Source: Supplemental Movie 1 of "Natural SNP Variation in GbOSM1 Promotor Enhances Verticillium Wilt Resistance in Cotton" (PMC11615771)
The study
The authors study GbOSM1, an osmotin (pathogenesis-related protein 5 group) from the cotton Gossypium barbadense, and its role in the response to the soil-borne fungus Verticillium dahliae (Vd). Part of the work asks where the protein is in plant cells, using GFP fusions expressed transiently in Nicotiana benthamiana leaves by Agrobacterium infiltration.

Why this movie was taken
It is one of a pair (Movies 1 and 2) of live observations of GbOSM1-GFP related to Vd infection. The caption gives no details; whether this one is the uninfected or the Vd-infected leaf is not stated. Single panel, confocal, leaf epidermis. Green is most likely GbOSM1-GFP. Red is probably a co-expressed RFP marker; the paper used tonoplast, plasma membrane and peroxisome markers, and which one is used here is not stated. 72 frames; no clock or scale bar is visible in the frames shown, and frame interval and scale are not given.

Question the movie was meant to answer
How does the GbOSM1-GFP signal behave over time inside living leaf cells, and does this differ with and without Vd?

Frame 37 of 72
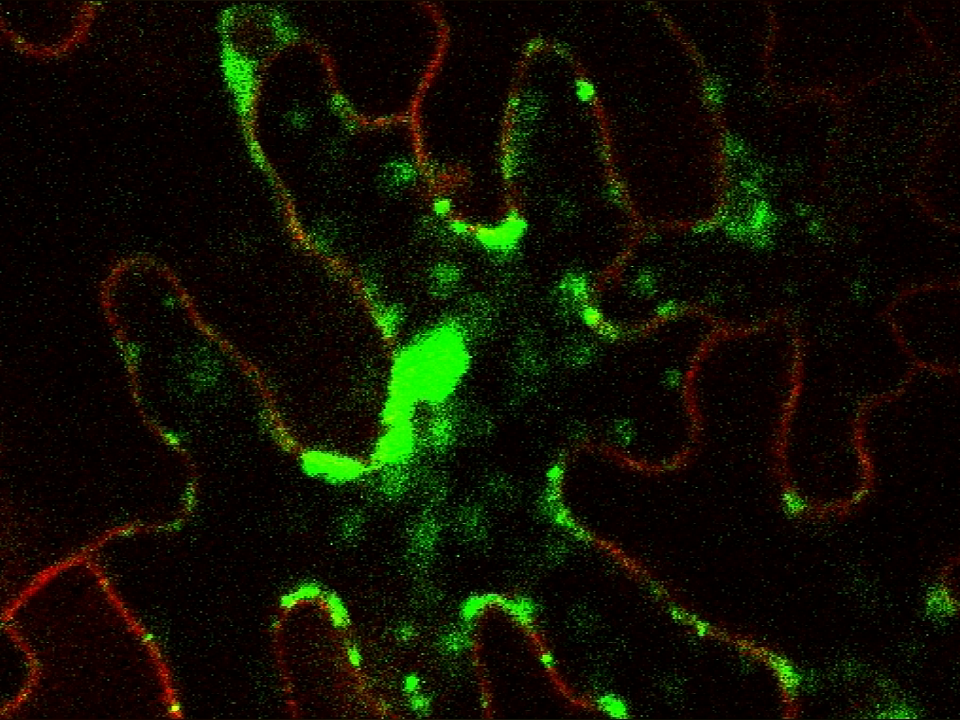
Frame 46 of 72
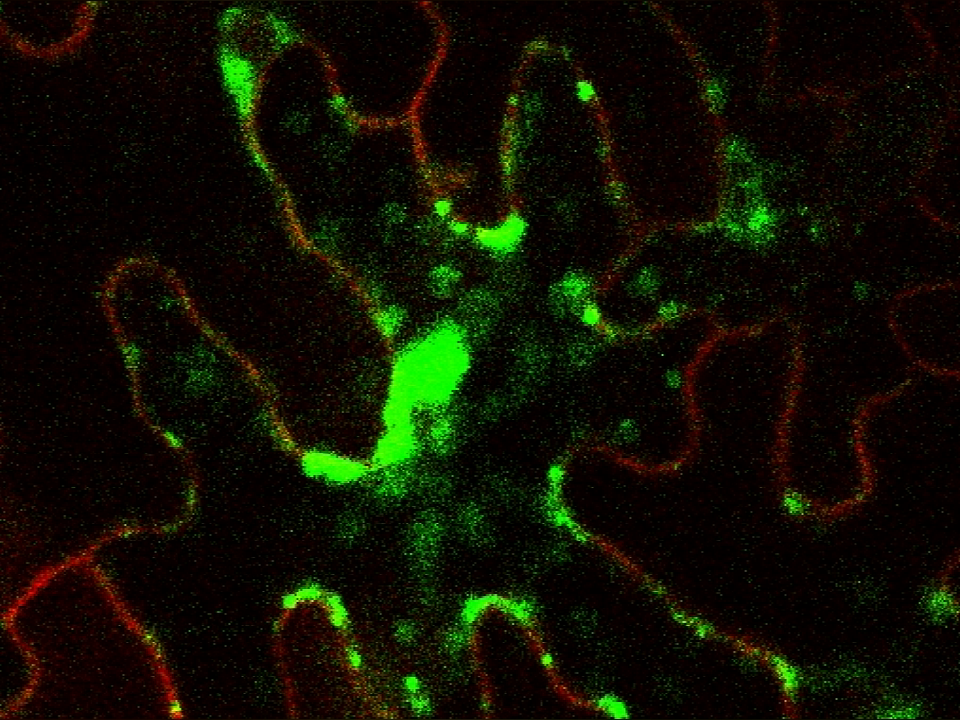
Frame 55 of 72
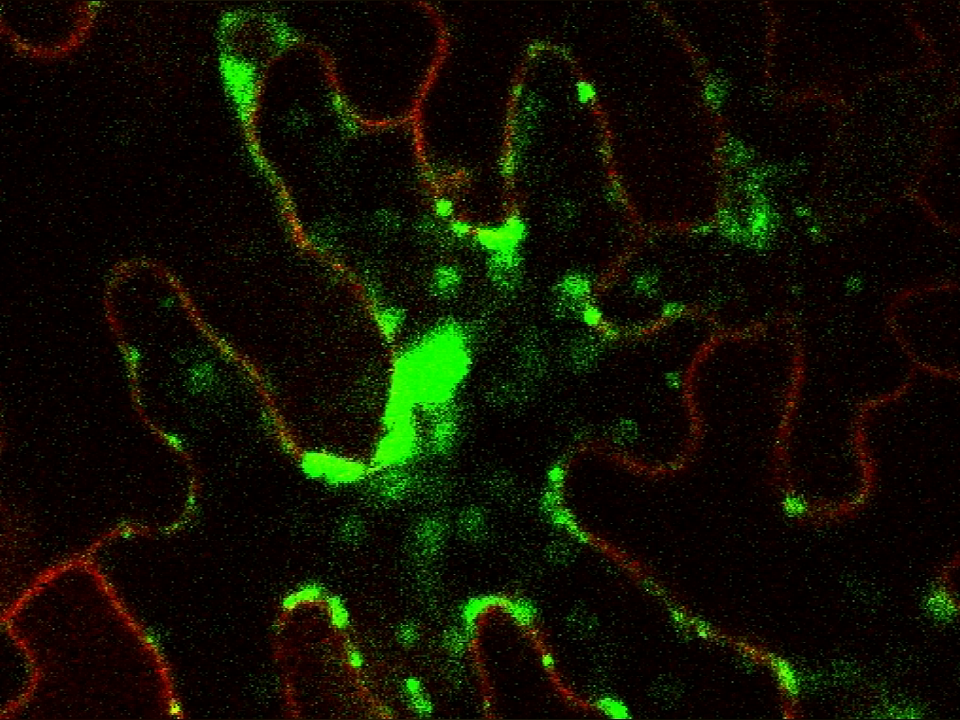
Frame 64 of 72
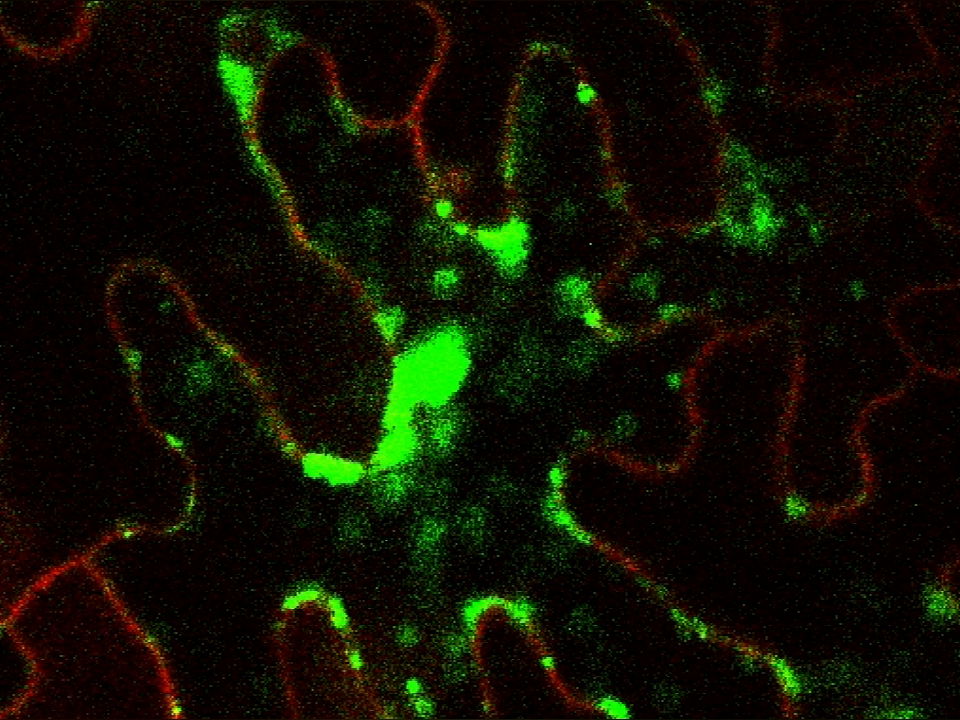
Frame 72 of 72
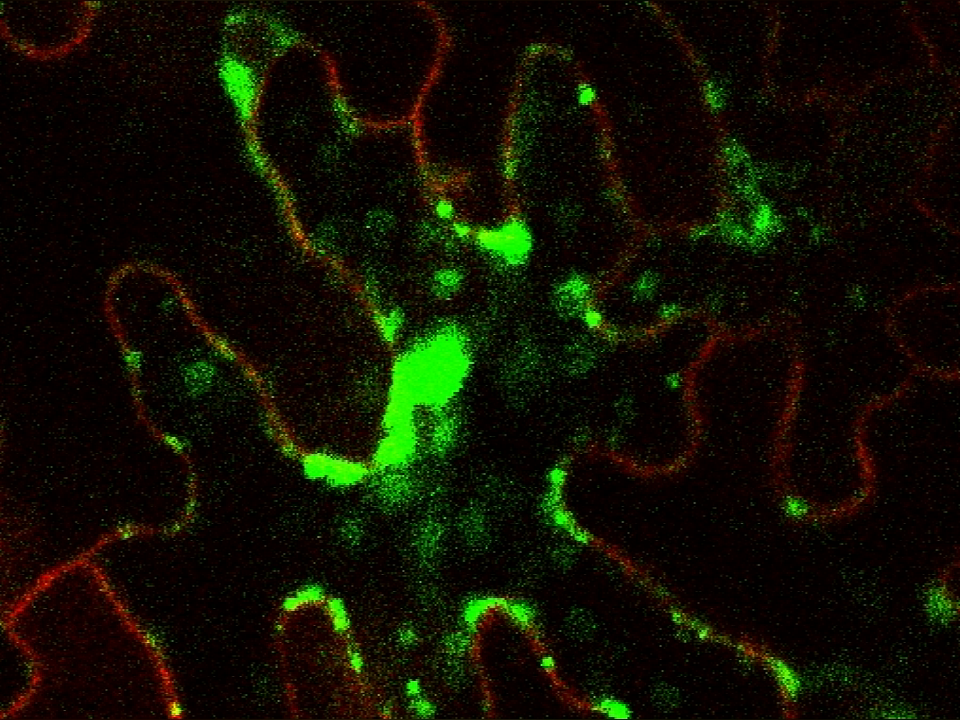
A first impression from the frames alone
A roaming GFP body docks on a lobe-tip cap, then merges and rounds up with it. Seen: a diffuse patch at the upper end of the mass moves toward the cap (about frames 43-51), touches it near 52-53 and forms an inward tail (55-63). The tail then shortens (64-65), leaving a smooth, broad deposit by 67-72. Inference: arrival, a long tailed stage and final rounding look like capture and relaxation of a deformable, cohesive material (ER-rich cytoplasm, a protein body or a condensate), not a chance overlap. The large mass keeps its irregular, angular outline throughout, so two GbOSM1-GFP deposits in one cell may differ in material state. Axial drift and display saturation could imitate part of the merging.

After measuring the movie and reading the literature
A drifting green body joins a cell-edge deposit
In one event in one living leaf cell, a faint green blob carrying a cotton defence protein drifts to a bright deposit at the cell edge, brightens and settles along one side of it, but the movie cannot show whether the two fuse.

What is missing comes first. Fusion needs proof that contents mix and that body and cap lie at one depth. This movie has one plane, no clock, no second label on the body, and a cap and mass clipped at the top of the display range. None of the files can supply those tests. The report therefore concerns one event in one cell.

That event is real. A faint, wide patch of GbOSM1-GFP lies off the upper end of the large mass, leaves at about frame 46 and reaches the bright cap on the neighbouring lobe at about frame 52. The cap's lower edge jumps about 16 px between two frames; a tail stands for about ten frames and drains between frames 61 and 65. The cap ends about 40% larger, while the mass keeps its area and outline. Slow focus change is likely, but would not make a local step beside steady structures.

The interpretation is less secure. The new signal ends as a band on the cap's right flank and the left part does not change. Circularity drops while the tail exists and then returns slightly above its earlier value. A body pressed and moved along the wall would do this; so might a slow merger.

Other bodies show that attachment is not final. A compact wall bead on the same lobe detaches at frames 25-27, becomes dim and wide, loses about two thirds of its signal in the plane and later regains most of it without returning to its site. This looks like movement in depth. It left the wall rather than the cap, so it is a parallel and not a reversed merger. In Movie 2 a body beside a thick deposit is carried past and leaves. Of three contacts or near-contacts followed, one joins, one parts and one, on the lower right lobe, is ambiguous: the body fades while the adjoining cap brightens. Also against my reading, the docking body shrinks only slightly on settling.

The suggested difference in material state between cap and mass has no support, since no body was seen to meet the mass.

The source paper reports vesicles and faster transport after infection, but I found no docking or merging in its relevant text, Figure 4, S13 or S14. Mobile protein bodies in this tissue, and their proposed coalescence, are known; clustered bodies can also stay ER-linked. This is one clear docking of a known kind; a fast unsaturated z-stack with photoconverted label would decide on fusion.

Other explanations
1) True fusion of deformable deposits (first reader), about 25%. For: tail stage and loss, larger smooth cap; possible slow transfer at the lower lobe. Against: signal goes to one flank only and the left cap is unchanged; a slow or viscous merger could still look like this. Not testable under clipping.
2) Overlap in projection at different depths throughout, about 8%. For: single plane, dim wide start, slow focus change, depth-like flicker of the released bead. Against: tail joins the cap, reaches display level and relocates with its outline.
3) Pure focus drift, saturation or compression, about 2%. Against: about 40 px translation and a one-frame local step while mass and left cap stay steady.
Two material states (yielding cap, stiff mass): not supported. 0 bodies were seen to meet the mass, and it is clipped and much larger.

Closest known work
Nearest, opened: PMC3224952. ER-targeted GFP-ELP protein bodies in N. benthamiana epidermis move stop-and-go on actomyosin, stop, and can be swept onto streaming strands or out of the confocal plane; coalescence into larger bodies is proposed there and cited as observed for prolamin bodies. Same: tissue, mobile GFP-rich bodies, exit from the plane. Left as new: one event of an osmotin-GFP body settling on a lobe-tip deposit; no new principle.
PMC4876836 (opened): leaf protein bodies stay within the ER and exchange contents through it; mobility suggested to be ER movement. Differs: fusion tags, photoconversion.
PMC12854901 (opened): synthetic condensates in N. benthamiana; no fusion events seen in nuclear ones.
PMC4419519 (opened): V2-GFP aggregates whose formation needs actin and microtubules; no single event followed.
PMC3659085 (opened): mobile GFP-ELP bodies in transgenic tobacco.
PMC13680970 (not opened; abstract): myosin XI organelle movement in N. benthamiana epidermis.

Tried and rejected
Intensity conservation: excess in cap plus corridor 90k (frames 49-51), 151k (62-63), 130k (70-72), defeated by clipping and focus change. Red channel as unclipped green readout: 20 in the mass, 50 in the cap core, follows the marker, unusable. Centroid tracking before frame 48 locked onto a neighbour; kymograph used instead. Block-difference event search found the target and the bead's release in Movie 1 but was not selective in Movie 2. My earlier statement that the lower-lobe body simply fades without merging is withdrawn: its neighbour cap brightens. My earlier statement that the docking body is compacted at the wall is also withdrawn. Searches for osmotin-GFP bodies found no direct match.

